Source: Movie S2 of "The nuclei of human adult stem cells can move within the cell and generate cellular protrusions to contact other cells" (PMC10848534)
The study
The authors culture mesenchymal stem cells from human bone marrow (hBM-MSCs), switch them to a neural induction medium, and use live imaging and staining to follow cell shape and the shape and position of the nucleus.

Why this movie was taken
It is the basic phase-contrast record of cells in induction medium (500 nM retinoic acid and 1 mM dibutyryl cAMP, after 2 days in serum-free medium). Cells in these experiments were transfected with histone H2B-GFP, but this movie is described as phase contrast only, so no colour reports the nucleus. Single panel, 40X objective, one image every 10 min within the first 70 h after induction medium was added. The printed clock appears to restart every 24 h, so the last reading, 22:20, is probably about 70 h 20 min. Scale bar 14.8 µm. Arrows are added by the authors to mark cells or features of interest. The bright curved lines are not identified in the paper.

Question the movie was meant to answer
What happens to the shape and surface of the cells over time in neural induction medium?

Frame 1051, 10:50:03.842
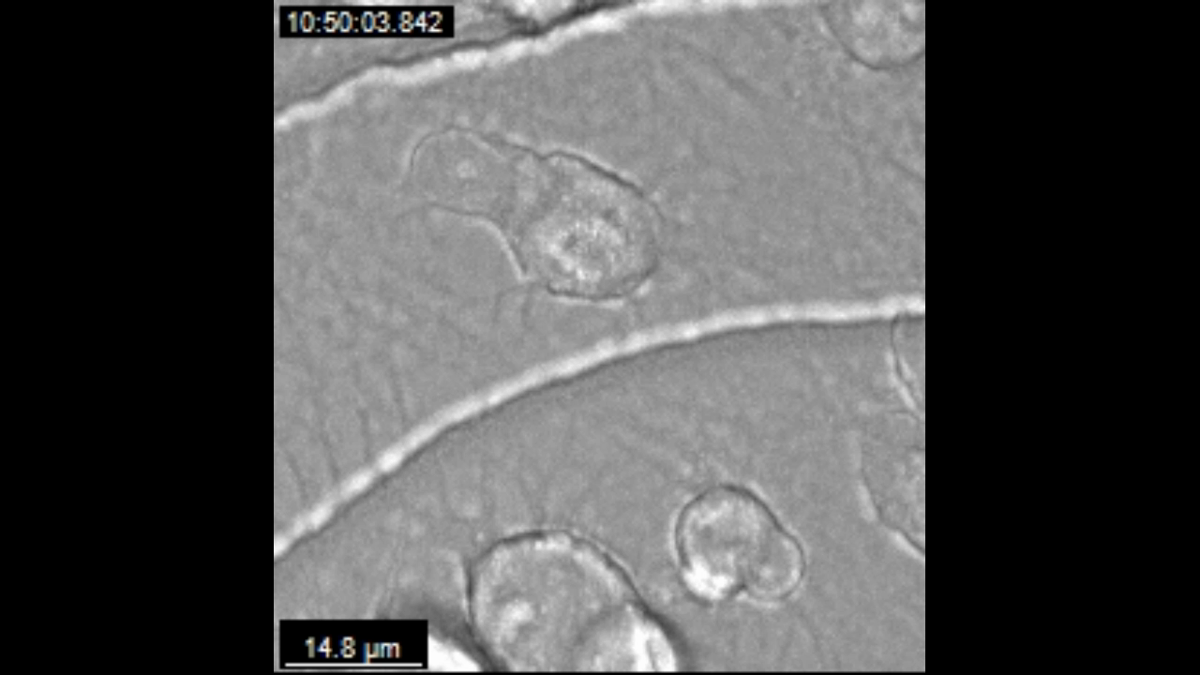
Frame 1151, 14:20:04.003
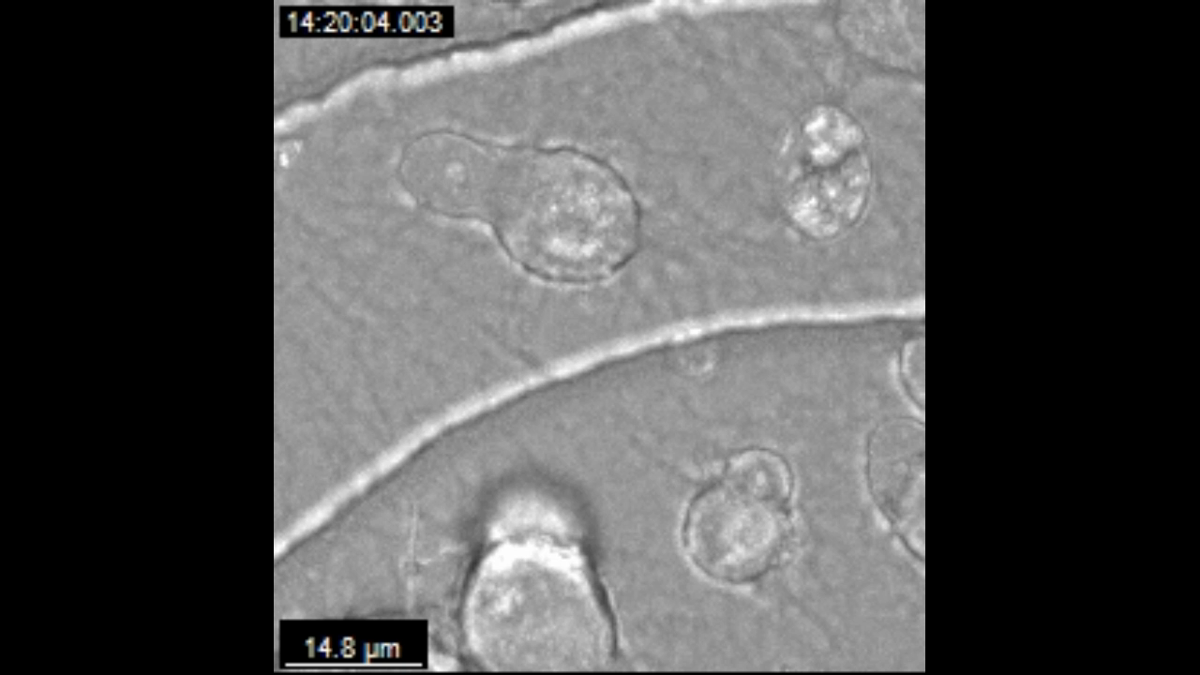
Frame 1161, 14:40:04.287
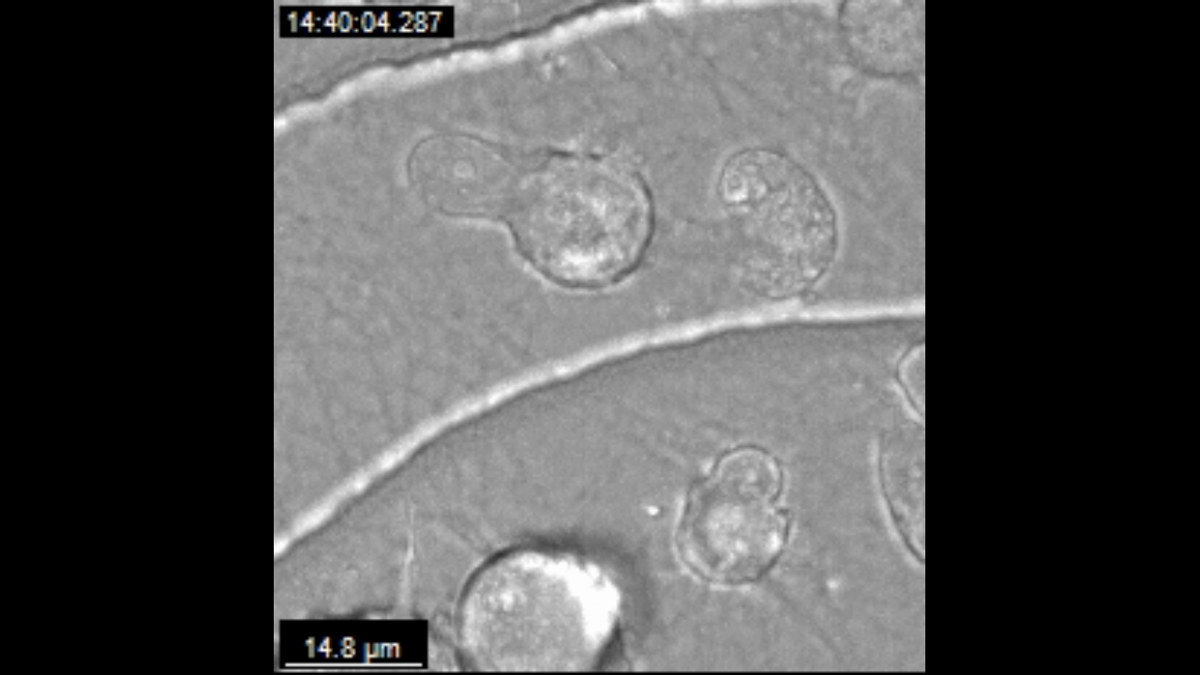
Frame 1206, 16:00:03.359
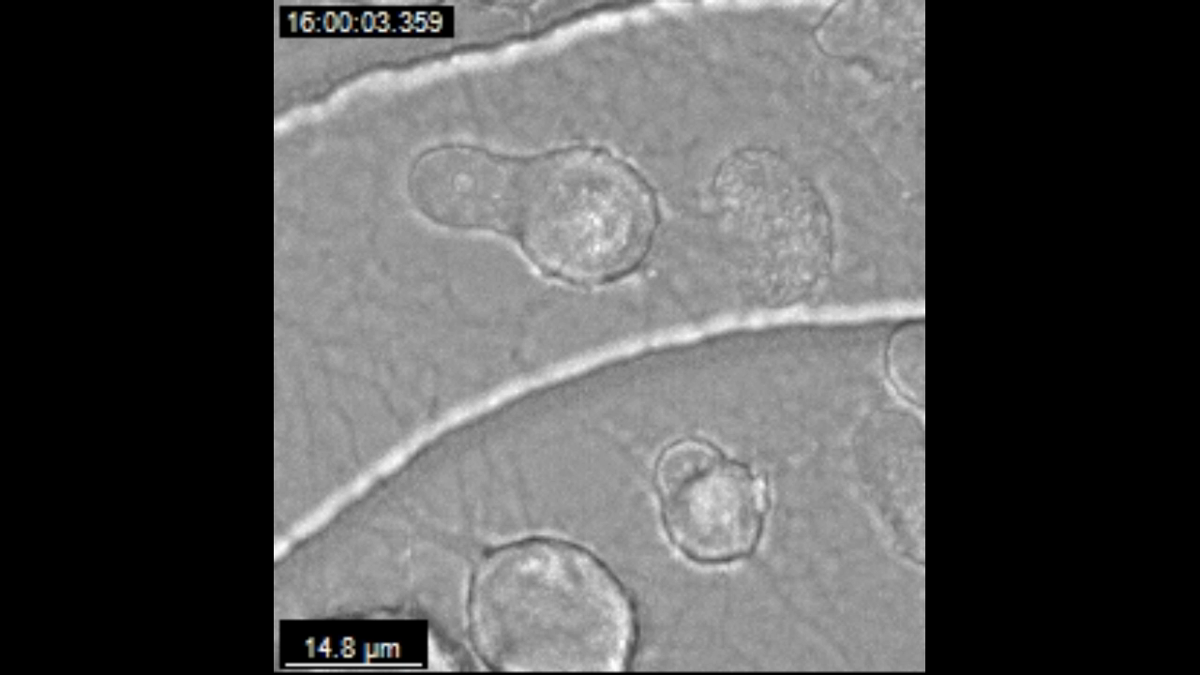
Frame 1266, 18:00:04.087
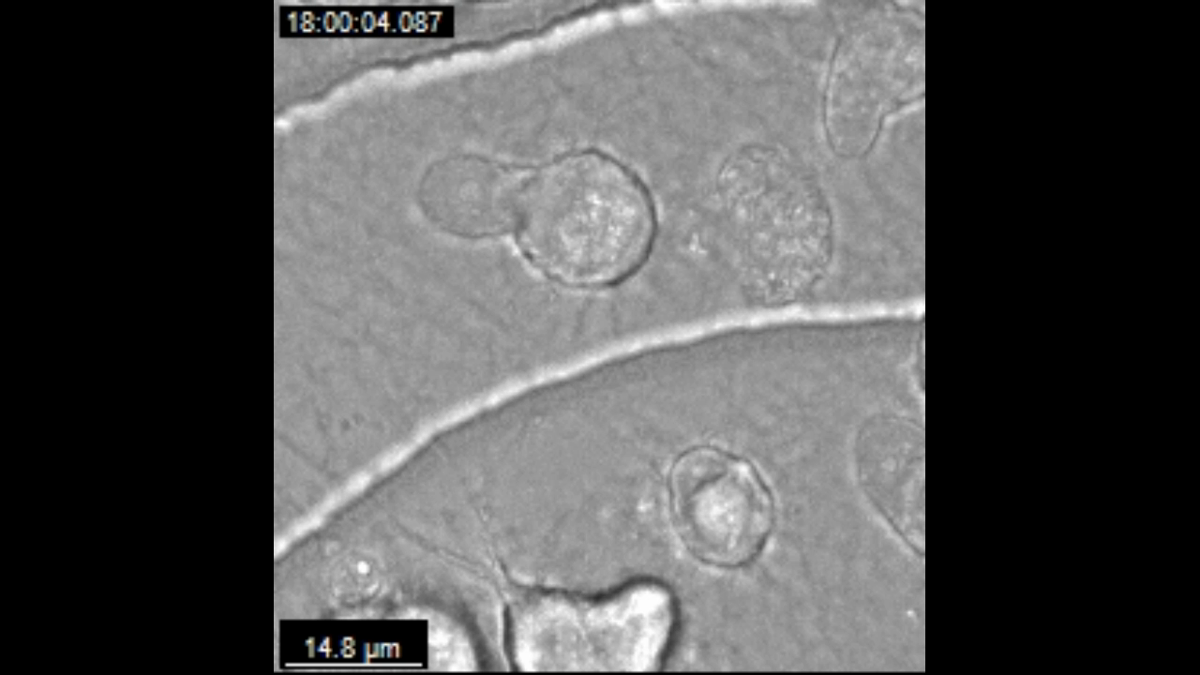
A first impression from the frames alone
A spotted, nearly granule-free compartment is kept apart from the granular cytoplasm for many hours, on a neck that narrows and opens. Seen: a clear lobe about 8 to 9 µm wide with one central, sometimes ring-like spot stands off the granular body, and coarse granules hardly enter it even when the neck is broad. Established: related H2B-labelled cells show nuclei filling such protrusions. Inference: this is a nucleus held almost outside the main cytoplasm for tens of hours without visible expulsion. How a cell sustains this near-enucleated layout, and whether gene expression and nuclear import are affected, is open.

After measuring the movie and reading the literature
Nucleus sits in a side bulge for hours
In one rounded human stem cell a smooth bulge with a single spot, very probably the nucleus although this cell has no DNA label, stays beside the grainy cell body for about 30 hours on a wide neck and then sinks partly back, and the source paper already explains such bulges as moving nuclei.

The test that would settle this finding, a DNA label in this cell, does not exist. What follows separates what is seen from what is inferred.

Seen, in one cell: a smooth lobe emerges around frames 833-885 and stands off the granular body through 905-1809, about 30 h. It is 8.5 +/- 0.35 um wide. Its spot is present in 43 of 43 sampled frames and exceeds the 99th percentile of 344 background searches by contrast in all of them, by blob strength in 39. Lobe texture is lower than body texture in 33 of 33 frames and granules are about five times sparser. The neck is where the first reading goes too far: 6.1-8.6 um, median 0.88 of the lobe's width, never a stalk. From about 1829 the lobe is partly taken back and granules come up beside the spot.

Inferred: the lobe is wholly or mainly the nucleus (about 0.9) and the spot a nucleolus (about 0.8). In labelled Movie S3 a lobe of like form is H2B-filled in 38 of 38 half-hourly panels, about 18.5 h, before retracting; a labelled cell in S15 keeps one in 13 of 13 sampled frames, about 15 h. In non-induced S1, neither of two followed cells forms a lobe in 24 frames. If a nucleus fills the lobe, granules are kept out without any gate at the neck.

Two results speak against a stronger claim. An unlabelled neighbour in S7 has a clear lobe but also a ring-like spot in its body, so a spot alone does not locate the nucleus. In S3 the nucleus sends a tail into the body in many earlier panels, and tailed or lobed nuclei are common in this system. 'Held almost outside the cytoplasm' is therefore not shown. Mechanism, gene expression and nuclear import are untested.

The source paper already explains the lobe. Fig. 1A follows this same cell to +34:20 and attributes its protrusion to nuclear movement; Figs 2 and 3 show nuclei with fibrillarin specks in protrusions poor in actin; Figs 4, 6, 7 and S3 show other H2B cells. The group's 2022 paper calls such protrusions transient. What I did not find there is the length of stay, counted here in one unlabelled and two labelled cells. That is a small detail of a described behaviour, and I score it low.

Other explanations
Rivals 1 and 2 compete on identity; 3-5 are separate questions.
1) Cytoplasmic bleb or vacuole with an inclusion, nucleus in the body: about 0.08. For: no label; the S7 neighbour shows a ring-like spot in its body beside a clear lobe. Against: no nuclear outline seen in this body; spot kept over 40 h; H2B fills the lobes of labelled cells.
2) One part of a tailed or two-lobed nucleus, the rest in the body: about 0.3 within the nuclear reading. For: tails into the body in S3, S10 and one S15 cell, and Figs 6 and S3B-C. Against: one spot-bearing lobe seen. Phase contrast cannot exclude it.
3) An active barrier or ring at the neck: about 0.05. For: width varies 6.1-8.6 um. Against: Fig. 3 protrusions almost devoid of actin, tubulin at the rim. No neck staining of this cell exists, so untested.
4) Focus or compression artefact: below 0.02. Lobe and granules are sharp in the same frames; spot contrast beats the null 99th percentile in 43 of 43 (LoG 39 of 43).
5) Medium stress or dying state as background cause: about 0.2. Neighbours die nearby; this cell keeps changing shape to the end. No viability marker, untested.

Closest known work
Nearest: PMC10848534 (source, opened): same cell, same nuclear explanation. It stresses movement; not found there are the stay beyond +34:20, neck width or granule counts.
PMC9712539 (opened by keyword passages), same group, 2022: H2B-GFP nuclei in the same induced cells make protrusions, called transient; round cells last for days. Left as new: the length of stay only (one unlabelled cell about 30 h; labelled S3 18.5 h, S15 about 15 h).
PMC8187441 (opened by keyword passages), 2021: nuclear remodelling and eccentric nuclei in induced adult stem cells; no timed nucleus-filled protrusion in the passages read.
PMC3206950 (search entry only): cytoplasmic blebs trap micronuclei on thin chromatin stalks; here a nucleus-sized body on a wide neck.
PMC7366696 and PMC4701494 (search entries only): erythroblast enucleation, with expulsion; none here.

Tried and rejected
Against the reading: ring-like spot in the BODY of an unlabelled S7 cell that also has a clear lobe; S3 tail entering the body; spot LoG above null in 39 of 43, not 43; lobe texture 1.4 times background; texture lower in only 9 of 10 late frames; slightly rougher lobe with a broad neck, r = 0.30. In S3 the H2B area is smoother than the body in 7 of 8 frames, ratio 0.62, but frame 1141 goes the other way (7.30 against 4.91) and a red-channel moire pattern lies over the green, so it is weak support. Late S3 masks (1441-1681) gave high texture, 6.2-10.2, because they take in cell edge and granules, and were not used. Neck tracing at 1781 and 1809 failed and was dropped; spot positions at 1781, 1809 and 1841 were re-annotated. A neck barrier was rejected as unnecessary. S3 dwell was corrected from about 16 h to about 18.5 h after a half-hourly count.

